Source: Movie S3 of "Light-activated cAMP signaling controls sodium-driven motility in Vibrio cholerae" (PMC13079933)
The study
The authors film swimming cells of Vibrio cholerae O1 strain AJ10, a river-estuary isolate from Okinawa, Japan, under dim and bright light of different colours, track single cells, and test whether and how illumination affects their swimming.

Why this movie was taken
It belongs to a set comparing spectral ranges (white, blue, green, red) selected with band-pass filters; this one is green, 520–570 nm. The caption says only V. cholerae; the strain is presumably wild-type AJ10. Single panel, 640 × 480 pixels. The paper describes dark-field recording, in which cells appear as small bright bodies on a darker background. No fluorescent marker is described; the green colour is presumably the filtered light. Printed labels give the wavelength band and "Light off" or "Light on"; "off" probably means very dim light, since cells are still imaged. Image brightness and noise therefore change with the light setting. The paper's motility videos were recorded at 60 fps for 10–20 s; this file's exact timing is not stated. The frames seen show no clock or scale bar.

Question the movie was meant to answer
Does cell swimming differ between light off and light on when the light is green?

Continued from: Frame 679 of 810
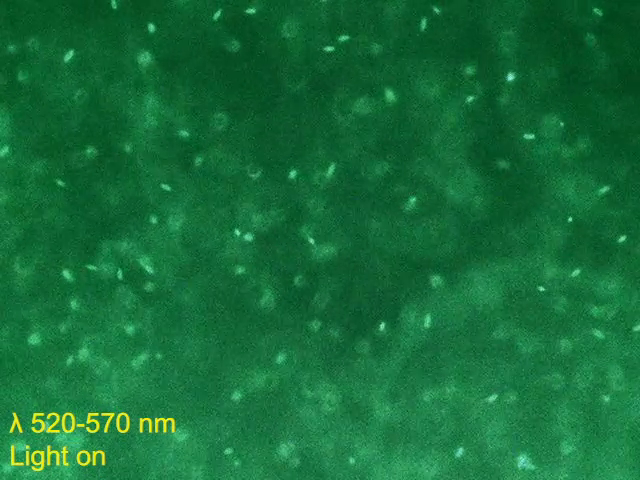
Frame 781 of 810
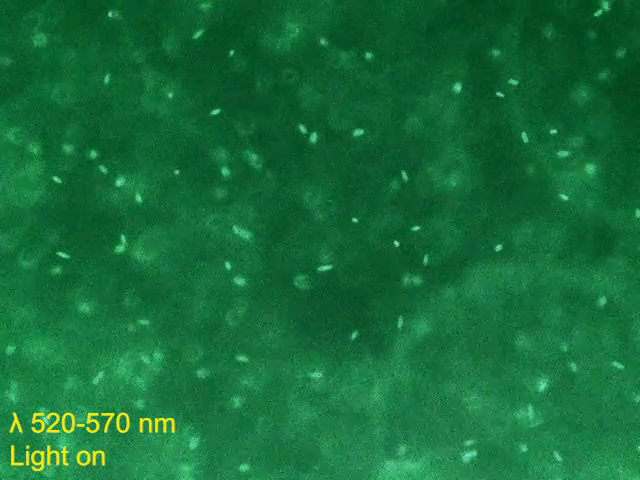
Most cells still swim after about 6.5 s of green light at the presumed 60 frames per second, with no late arrest, crowding or clear loss from the focal layer, and their typical speed remains level. Sharp rods travel in many directions, and close pairs left of centre form and separate, so these look like passing swimmers rather than adhering cells. One rod just right of centre swims rightward for more than a body length and then backs along its path, another sign that motors still switch.

A held cell in the upper right stays put but swings from lying nearly across the field to pointing steeply downward. It was one I called attached or non-motile; it is now probably anchored near one point and pivoting, by motor torque or passive wobble. The left-of-centre pair and the top-right rod also remain, so this small held fraction shows no obvious growth.

Continued swimming argues against green light collapsing the sodium gradient or jamming motors. It does not exclude a rhodopsin-like sensor acting through CheY, because a modest change in reversals would need longer tracks, and a modest change in speed would need a dim-light baseline recorded at the same camera timing.

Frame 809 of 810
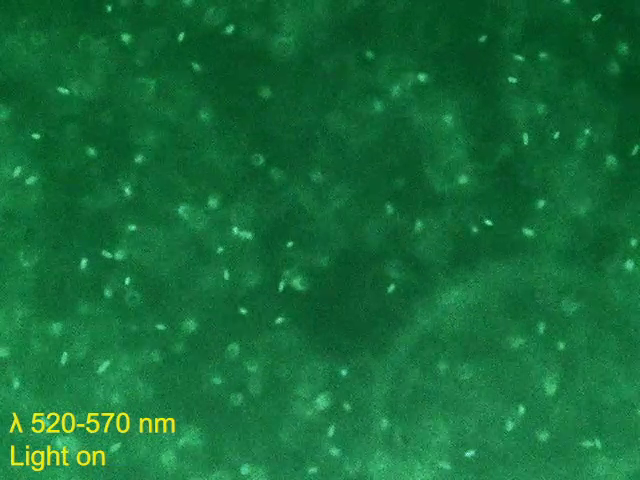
The population is still swimming at the end of the movie, nearly 7 s into green light at the presumed 60 frames per second, and one cell gives the clearest reversal. In the lower left, a rod moves up and right along its own axis by two or more body lengths, then backs down the same line by more than one length with almost the same orientation. It can be followed without a break and no similar rod crosses it, so this is one cell changing direction. In other work, *V. cholerae* reversals turn the path by about 170°, while flicks turn it by about 90° (PMC8478464), so this is a reversal. The held pair left of centre stays put meanwhile, so stage drift cannot explain it. Reversed flagellar rotation is the likely cause, perhaps CheY-driven.

With the earlier reversals, this shows that green light has not abolished switching. The fixed upper-right rod and a neighbour above it also hold position, while surrounding cells redistribute.

Overall, green light causes no evident arrest or aggregation. Cells step about a fifth farther per frame than in dim light, but image timing changes by a similar amount, so a modest speed-up is neither shown nor excluded, and a change in reversal rate remains untested.

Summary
Each *Vibrio cholerae* cell swims with one polar flagellum. From other work, sodium flow through PomA/PomB turns its motor, and phosphorylated CheY controls reversals. At a presumed 60 frames per second, the population spent about 6.5 s in dim light (frames 1–387). Cells were already swimming then, on separate, mostly straight paths at a steady typical speed of roughly ten body lengths per second, with a few reversals and a few cells held in place. Bright green light arrived near frame 389, ahead of the label change by frame 405, and overexposure hid most cells.

From about frame 425 (0.6 s after the switch), the clearing view revealed many cells at different depths. Rods swam on independent, nearly straight courses, and their typical speed stayed level from about frame 480 to 809. Several cells reversed along their own line, most clearly one near frame 800, while a minority held their places. After about 7 s of green light, the cells showed no evident general arrest, accumulation or loss.

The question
The movie answers this only partly. *V. cholerae* swims before and during 520–570 nm light, with no large slowing or shutdown. Tracked cells step about a fifth farther per frame in green light, and added noise does not remove this difference. But the cadence of distinct camera images also rises by about a fifth with the light, and cells move about equally far per distinct image. If the file preserves real time, the cells sped up modestly; if not, the gain is a playback effect. The companion movies do not settle it: under white light the step per frame rises by about 40%, but the image cadence rises too, while under red neither rises. Overexposure around frames 389–423 hides much of the period when a fast response could occur, and the greater number of cells seen later reflects visibility. Reversals occur in both phases at a similar low frequency in these short tracks, too few to show a change.

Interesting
First, a curved body about four cell lengths long appears in frames 447–475, pivots, and then seems to travel along its axis before fading. It could be a filamentous cell, still driven by a flagellum; in other work filamentous *V. cholerae* do swim, more slowly than normal cells (PMC11708025). I have low to moderate confidence, since a chain or debris is possible. Membrane and DNA stains with high-speed tracking would test this.

Second, a few cells stay in place for seconds, and two change orientation while held. A similar share was held in dim light, and the site left of centre was occupied before the switch, so green light need not have caused it. They may be anchored near one point, by a pole, pilus or flagellum, as in early surface attachment. I am fairly sure they are held, but unsure how, or whether the motor drives the turning. Pilus mutants, motor mutants and surface-focused imaging could separate these.

Third, a lower-left rod near frame 800 moves along its axis and then backs down the same line, followed without a break. I am confident that it reversed, less so that CheY drove it. Longer tracks of wild-type and *cheY* mutant cells, with a labelled flagellum and a fixed camera frame rate across both light levels, would test the cause and show whether light changes the rate.

